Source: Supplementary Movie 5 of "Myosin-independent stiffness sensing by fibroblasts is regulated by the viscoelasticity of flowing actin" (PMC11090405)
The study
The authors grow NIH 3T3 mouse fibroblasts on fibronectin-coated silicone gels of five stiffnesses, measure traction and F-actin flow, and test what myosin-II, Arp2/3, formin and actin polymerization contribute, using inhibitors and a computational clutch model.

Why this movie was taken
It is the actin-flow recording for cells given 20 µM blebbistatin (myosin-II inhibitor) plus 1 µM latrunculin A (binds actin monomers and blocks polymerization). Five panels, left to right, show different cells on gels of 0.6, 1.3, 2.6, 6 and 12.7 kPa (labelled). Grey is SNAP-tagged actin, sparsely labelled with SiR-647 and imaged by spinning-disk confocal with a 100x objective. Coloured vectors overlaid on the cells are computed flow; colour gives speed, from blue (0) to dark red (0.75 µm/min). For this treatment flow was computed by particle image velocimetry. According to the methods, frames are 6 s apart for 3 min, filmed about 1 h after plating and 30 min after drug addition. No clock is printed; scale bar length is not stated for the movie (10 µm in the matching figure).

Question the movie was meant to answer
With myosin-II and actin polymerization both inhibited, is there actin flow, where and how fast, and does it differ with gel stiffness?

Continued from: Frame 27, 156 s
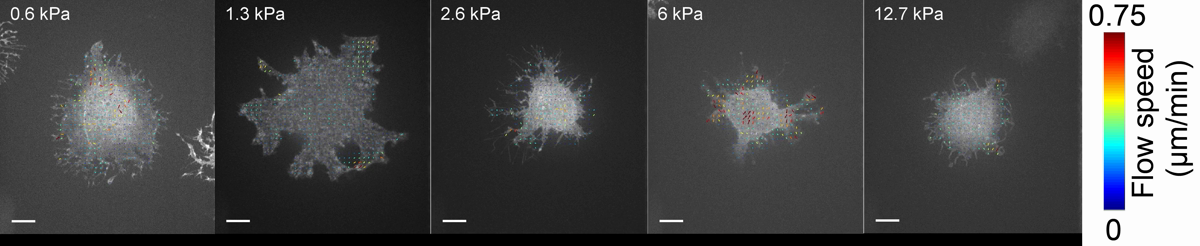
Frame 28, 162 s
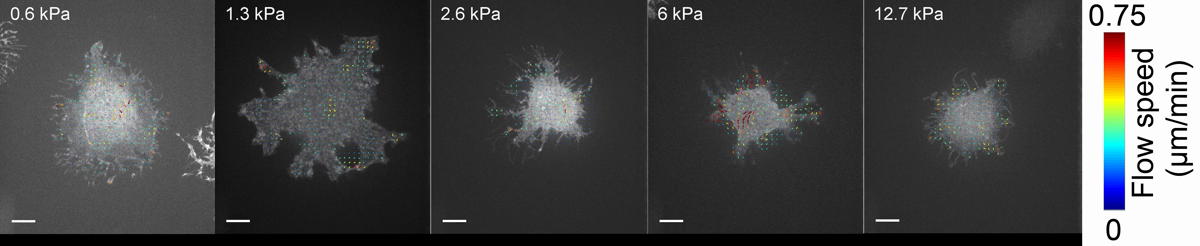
The 6 kPa fibroblast shows a patch of fast vectors low in mid-body that extends toward the flank beside the side process, their axes turning gradually from one neighbour to the next. Crosslinked actin yielding together would do this, though overlapping velocimetry windows can also smooth errors. Its survival for a third frame adds little, because neighbouring fields probably share images, and the small bright actin ring in the lower body below the patch stays in place. A brief, shallow slip of cortex is therefore possible, by passive release or residual myosin, but noise in a cell whose label has dimmed by about a third could look the same. The side process and upper edge stay fast while the base of the opposite process slows, which weakens whole-cell drift; no process clearly shortens.

The 1.3 kPa lower lobe stays moderate with a faster rim that holds its position. The 0.6 kPa body remains scattered. The 12.7 kPa cell gains some moderate vectors, too brief to count as flow, while its long process ends as a short stub. The 2.6 kPa cell stays mostly slow. No cell organises edge-to-centre flow.

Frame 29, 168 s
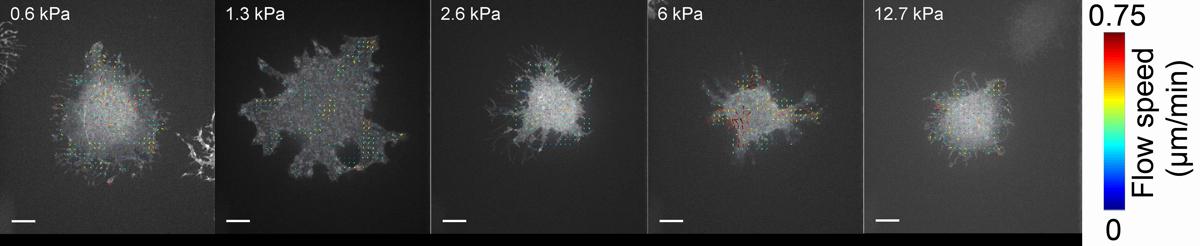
The 0.6 kPa fibroblast still shows no contraction. Its fastest body vectors thin out within 6 s and give way to scattered moderate ones, while the bundle keeps its position and curve. Below the bundle's lower end and along the nearby margin, slow actin now reads moderate in small groups with partly shared axes. Thin cortex yielding slightly would give this, but it is one frame, and the dimming shared with the background could have altered the tracking. A club-tipped process at that margin reads faster without shortening, so it is probably wavering rather than retracting.

The 6 kPa cell keeps its fast lower-body patch, still reaching the flank beside the side process. Because neighbouring fields probably share images, this repeat does not by itself show continued movement, and the small bright ring in the lower body stays in place, so a brief slip and tracking noise remain hard to tell apart. The 1.3 kPa lower lobe eases while its upper lobe stays moderate. In the 12.7 kPa cell, moderate vectors become commoner around the margin as well as over the body, without a common inward direction, so they do not amount to flow, and the remaining stub of the long process does not move. The 2.6 kPa cell remains mostly slow.

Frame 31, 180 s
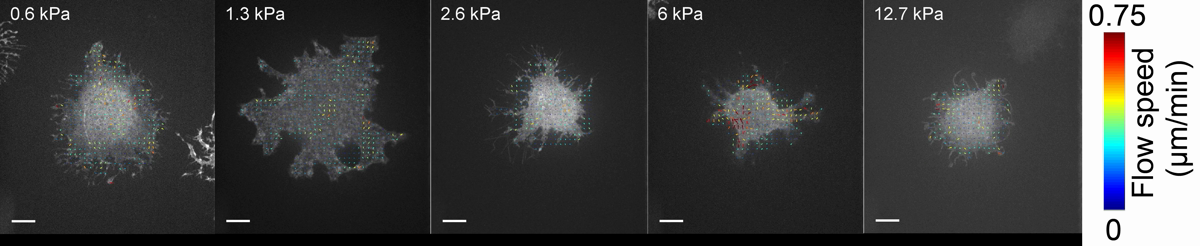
The fibroblasts end the recording without organised edge-to-centre flow, and their processes and lobes hold their shape over these last 12 s. In the 12.7 kPa cell, the curled, club-tipped processes keep their length while the body's fine actin texture flickers, as diffusing labelled monomers and short filaments would make it. The flow vectors in every cell repeat unchanged from 168 s, probably because velocimetry has no later frames to compare, so the 6 kPa patch's apparent persistence adds no evidence of continued movement.

Across the whole movie, two structures clearly withdrew. The 1.3 kPa lower rim moved about 2.2 µm inward in the first 66 s, faster than the scale can show, then nearly stopped. The 12.7 kPa cell pulled in one long process by about 5 µm between 78 and 156 s, which the vectors barely sampled. Without polymerization to rebuild them, such edges cannot recover once tension from membrane, cortex or residual myosin wins. Other lobes moved only a few tenths of a micrometre, some reversibly, so most of their fast vectors report brief slips or tracking error. One cell per gel shows no orderly trend with stiffness, but cannot exclude one.

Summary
In untreated fibroblasts, actin assembly at the edge and myosin-II pulling drive actin inward, while integrin clutches bound to fibronectin resist the flow and load the gel. Here blebbistatin and latrunculin A suppress both drives. From 0 to 180 s no cell organised edge-to-centre flow, and most outlines and thin processes held, so the remaining actin and adhesions still supported cell shape.

Two structures did retract. In the 1.3 kPa cell, an actin-rich rim around a gap in the lower lobe withdrew about 2.2 µm in the first 66 s (near 2 µm/min, above the scale), changed from bowed out to slightly concave, and then nearly stopped. In the 12.7 kPa cell, one long curved process was pulled in by about 5 µm in steps between 78 and 156 s. The 6 kPa lobes made small slips of about 0.2 µm toward the body at 36-42 s, largely reversed later. Tension in membrane, cortex or rim acting on failing adhesions probably drove these, though residual myosin is possible. The 0.6 kPa body gave scattered, conflicting vectors, mostly suggesting tracking error. The 2.6 kPa cell stayed mostly slow. Vectors repeated after 168 s, so later flow is unmeasured.

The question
The movie answers partly. Organised retrograde flow is absent on all five gels, as the frames at 0, 84 and 144 s show. By contrast, Supplementary Movie 1 (probably the untreated cells) has continuous inward bands at several edges on a scale reaching 2 µm/min. What remains here is local: the 1.3 kPa rim is real and fast until about 66 s, while most actin elsewhere reads slow. Much of the other fast signal cannot be separated from noise. Each vector field appears to average about 18 s, so a patch lasting two or three frames is not independent evidence, and fast vectors in the 6 kPa cell multiply as its label fades. The fading itself may be bleaching, since cells in other movies of the study fade too. Retraction and speed show no orderly trend with stiffness, but one cell per gel cannot exclude one.

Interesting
First, the 1.3 kPa rim retracts quickly and stops once it is slightly concave between anchored ends, leaving faint material behind. In U2OS cells, balance between surface tension and line tension sets the curvature of edge arcs, and such arcs can form without myosin IIA [PMC8391736]. Failed adhesion under a tense rim would fit. The motion is certain; the cause is a guess. Imaging paxillin with actin would show whether adhesions release first, and adding a ROCK inhibitor would test residual contractility.

Second, the 12.7 kPa cell pulls in one long process in steps while its curled neighbours persist, and the 0.6 kPa cell keeps a long bundle. The persistent structures may be stabilised by bundling proteins and better anchorage. The difference is clear; the mechanism is a guess. Photobleaching them and staining fascin, alpha-actinin and tropomyosin would test it.

Third, the 6 kPa lobes slip toward the body and ease back, as an elastic network might, while later fast patches that reach the body have no clear matching displacement. Confidence is low to moderate; fixed cells imaged the same way would give the tracking-error floor.

